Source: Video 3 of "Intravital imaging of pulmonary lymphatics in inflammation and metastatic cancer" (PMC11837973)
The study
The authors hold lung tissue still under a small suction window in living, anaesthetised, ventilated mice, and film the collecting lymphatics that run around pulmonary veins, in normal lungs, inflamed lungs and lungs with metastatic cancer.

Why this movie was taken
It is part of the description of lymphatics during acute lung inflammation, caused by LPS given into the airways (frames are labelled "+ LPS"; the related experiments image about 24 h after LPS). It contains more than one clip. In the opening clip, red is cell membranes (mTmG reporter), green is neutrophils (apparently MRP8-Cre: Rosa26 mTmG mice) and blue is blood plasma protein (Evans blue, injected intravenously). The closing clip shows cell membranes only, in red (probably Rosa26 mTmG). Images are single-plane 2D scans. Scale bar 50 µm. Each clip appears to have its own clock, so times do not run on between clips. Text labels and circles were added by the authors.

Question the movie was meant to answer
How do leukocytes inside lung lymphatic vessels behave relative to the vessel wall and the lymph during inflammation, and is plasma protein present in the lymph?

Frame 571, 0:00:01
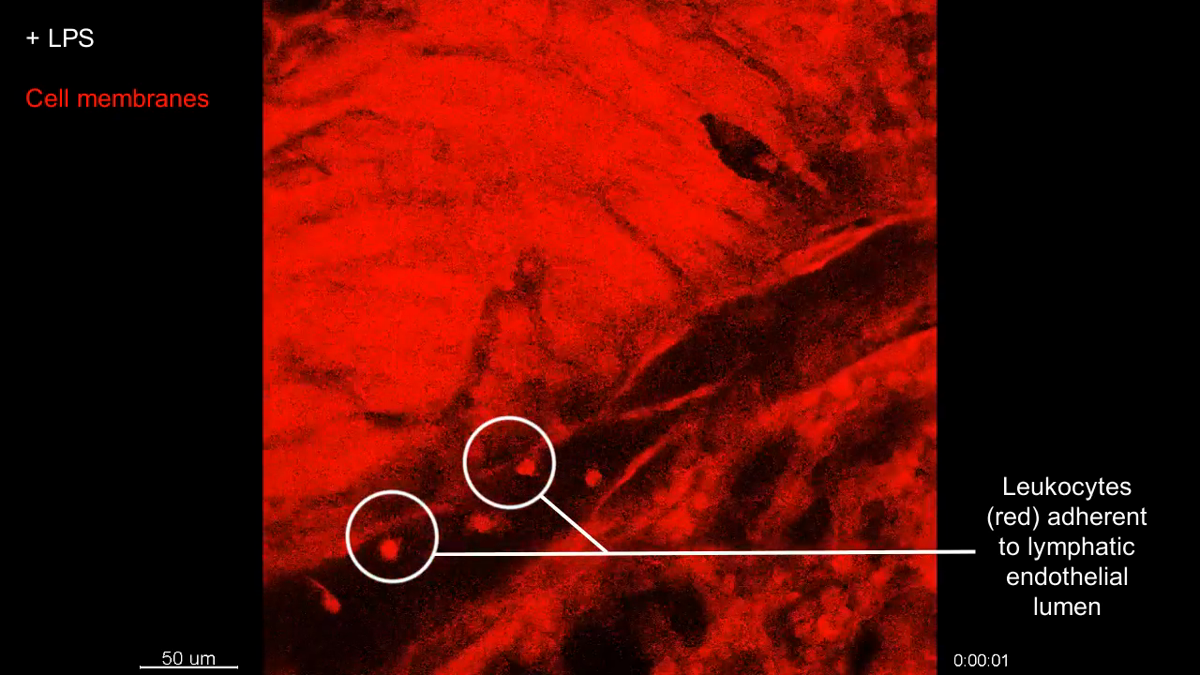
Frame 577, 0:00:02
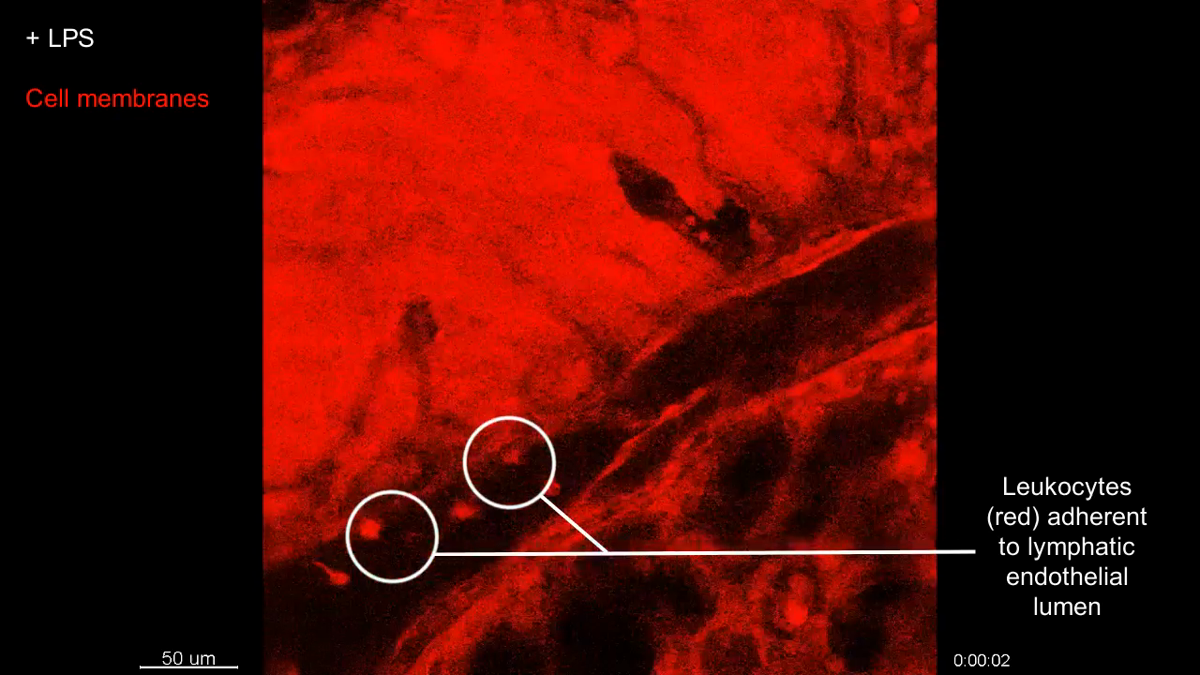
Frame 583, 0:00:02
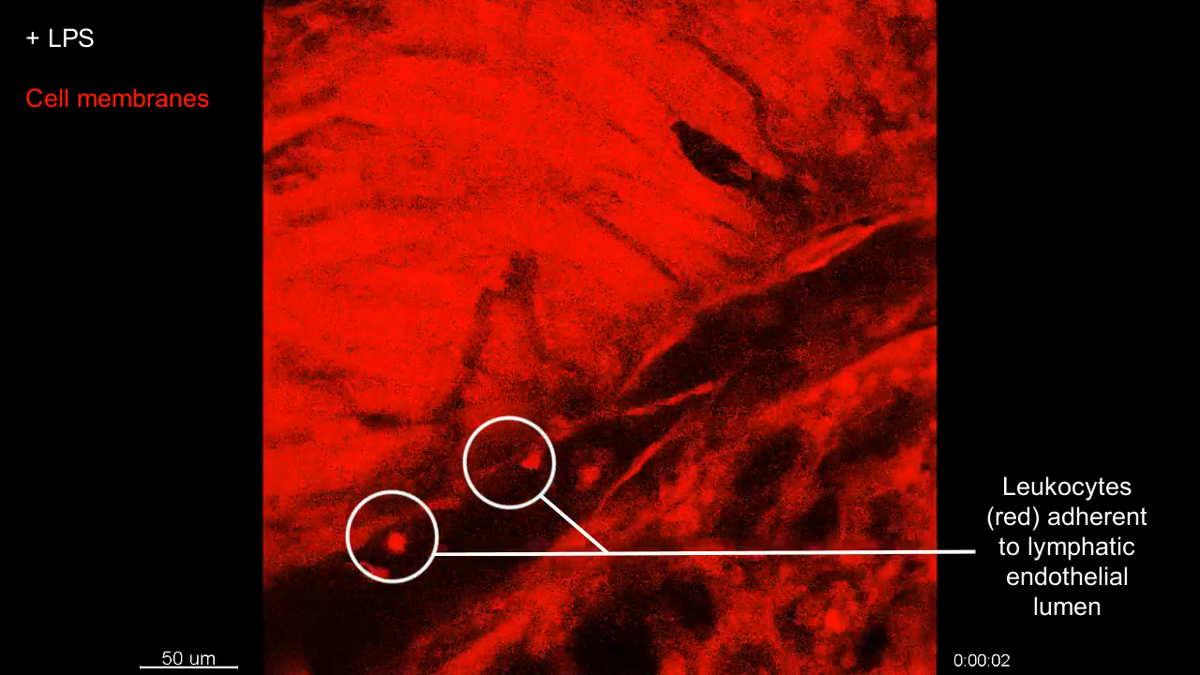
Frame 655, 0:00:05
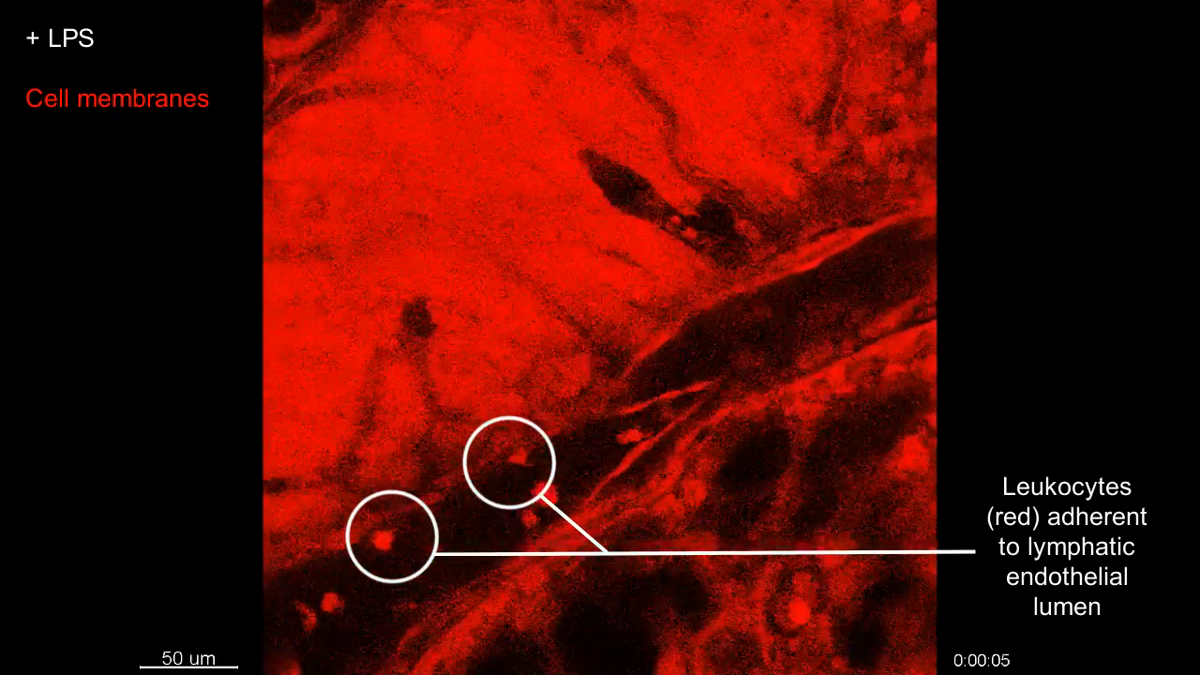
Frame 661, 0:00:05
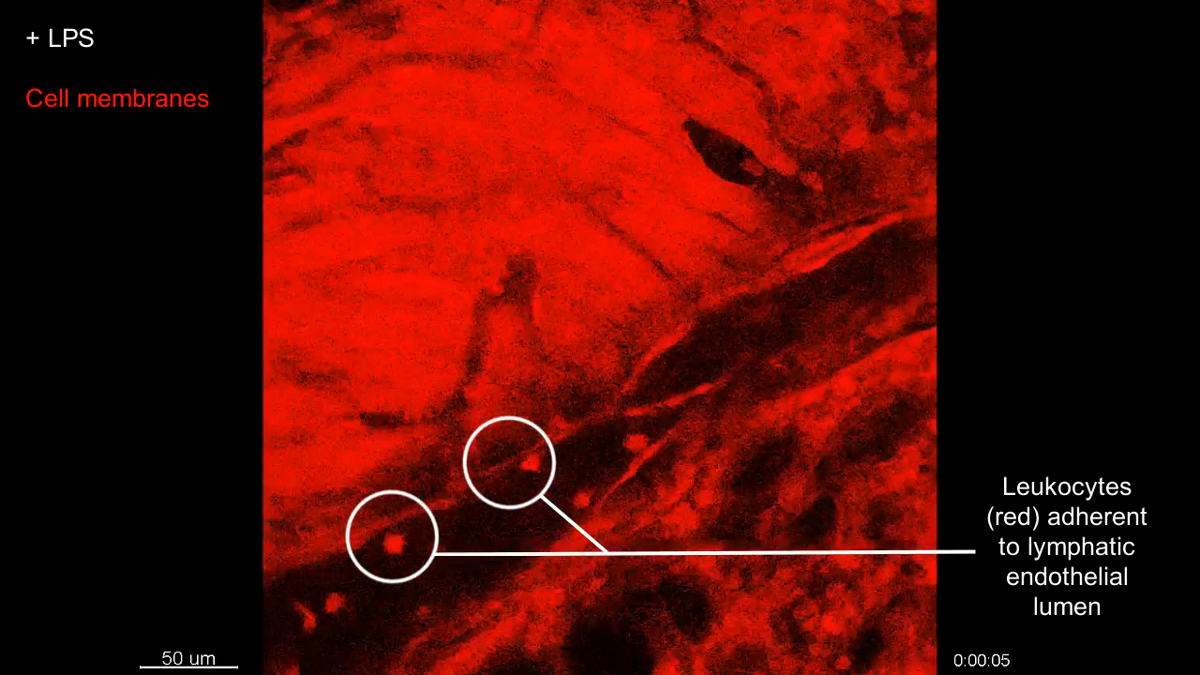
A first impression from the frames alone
The lymphatic valve opens and narrows in step with the slide of the neighbouring vein, and cells jump forward on the opening stroke. The leaflets broadly part on the vein's outward stroke and draw together on its return, about every 0.6 s. Cells cross on opening and slip back on recoil, with forward steps larger than backward ones. Lumen width shows no separate slow contraction. The movie therefore suggests that breathing movements pump lymph passively through valves, even in inflamed lung. The 0.6 s rhythm appears in all three clips, which makes a sampling alias of the heartbeat less likely, but airway pressure is not recorded. Opening could reflect pressure, wall traction or a focus shift.

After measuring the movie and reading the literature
Lung lymph valve shifts with the breathing rhythm
In one inflamed mouse lung, the vein beside a lymph vessel slides back and forth about 107 times a minute, probably because of the ventilator, and the picture of the lymph valve changes in step with it on average, but not identically in every breath, while the claimed forward jumps of cells could not be confirmed.

Two parts of the finding fail or remain untested. Forward jumps of cells on valve opening were not confirmed: in 123 steps, coupling to the vein's phase was not significant (p=0.075), and cells stuck to the wall moved in nearly the same pattern. The claim that breathing pumps lymph through this valve needs airway pressure, a pause in this vessel and volume imaging, none of which the file contains.

What is firmly there is the slide. A mark in the vein wall travels at least 54 um and back every 0.56 s through about 25 cycles, while lung on the other side of the lymphatic moves about 4 um. The valve lies between them.

Breathing is the probable cause. The reader's defence against a heartbeat alias, that three clips agree, is weak because they share a scan rate. The better evidence is the authors' own Video 1: in 2 of 2 clips, control and LPS, the slide almost vanishes when the ventilator stops and returns afterwards. Those are other vessels. Measured rates run at 0.82-0.85 of the stated ventilator rates, and Video 2 at low tidal volume gave no clear ventilator peak.

The valve follows on average, not strictly. Pictures averaged by vein phase show leaflets apart on the outward stroke and touching at its end, as the reader said, with a second, narrower parting at the end of the return. Tip brightness carries a reproducible second harmonic (p<0.001, halves r=0.72). Single breaths are less tidy. In 24 consecutive scans read by eye, unblinded, leaflets were parted at 4 of 6 leftmost turns and 3 of 5 outward strokes; both partings occurred in 1 of 5 cycles. One gap score had no first harmonic and failed between halves, ridge position of the upper leaflet was not significant, and a leaflet-free patch predicts vein phase equally well. Focus shift or heartbeat may therefore contribute. In Video 1 LPS with ventilator on, averages show one parting per breath, not two.

The source paper already holds the main idea: Figure 2 shows ventilation-driven valves in control lung, cell tracks in LPS lung that surge and recoil with the ventilator, and faster cells at higher tidal volume. It also shows that flow continues in inflamed lung during pauses, so breathing is not the only drive. What is left is small: in one vessel, an LPS valve the paper's wording would call asynchronous keeps a partial relation to breath phase.

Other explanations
(1) Aliased heartbeat, true 5.9 Hz at 7.7 scans/s: about 6% for the slide. The reader's argument from all clips sharing the rhythm fails, since clips share a scan rate; the Video 1 pause is the real evidence against, but in other vessels.
(2) Focus or out-of-plane motion as the whole cause of apparent leaflet parting: about 25%. For: the leaflet-free patch decodes phase equally well; walls blur at opening in Video 1 LPS. Against: both leaflets stay sharp in open bins 6-7.
(3) Heartbeat driving part of the valve motion: about 30%. For: in Video 1 LPS with the ventilator off, motion remains at 3.54 Hz, close to twice 1.777 Hz, and some valve measures carry weak 2.3 Hz power. Against: little extra variance from 2.32 Hz once breath phase is fitted (0.3-3%).
(4) Valve asynchronous with ventilation, as the paper says for LPS: partly open. For: incomplete cycle counts and 15-38% explained variance. Against: significant phase relation on average.
(5) Intrinsic contraction of the lymphatic: under 10%; clip too short to exclude.

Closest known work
Nearest, opened: PMC11837973 (the source). Same: ventilation-driven valves in control, forward/back cell motion with the ventilator in LPS, faster flow at higher tidal volume. Different: it calls LPS valves asynchronous. Left as new: only that one LPS valve keeps an average, incomplete relation to breath phase. PMC11430110 (opened, one passage; preprint): same wording. PMC13071358 (opened, passages): respiratory and cardiac tissue motion as extrinsic lymph pump in the thorax; passages read concern mainly diaphragm, intercostal and pleural vessels. PMC7763507 (opened, passages): extrinsic pumping in general. PMC12828174 (opened, passages): respiratory and cardiac effects on the thoracic duct, inconsistent. PMC6650476 (not opened, search entry only): model of valve leaflet mechanics. Three searches.

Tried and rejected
Normalised phase correlation missed visible motion; template tracking replaced it. Weakest-link contact score did not sort open from closed frames in clip 3 and was misplaced in the Video 1 pause, so it says nothing about valve opening with the ventilator off; in Video 1 ventilator-on its harmonics were significant (p=0.001 or less), not relied on. Ridge-gap score reads the widest opening as zero; it first suggested opening only at the leftmost position, contrary to the reader, and did not reproduce between halves. Linking spots including the valve region was contaminated by fixed tissue. The cell kymograph was too broken to follow crossings. Video 2 valve averages were blurred and the control crop cut off leaflet tips. An earlier reading, that the valve regularly parts twice per breath, was dropped after counting single cycles (1 of 5).

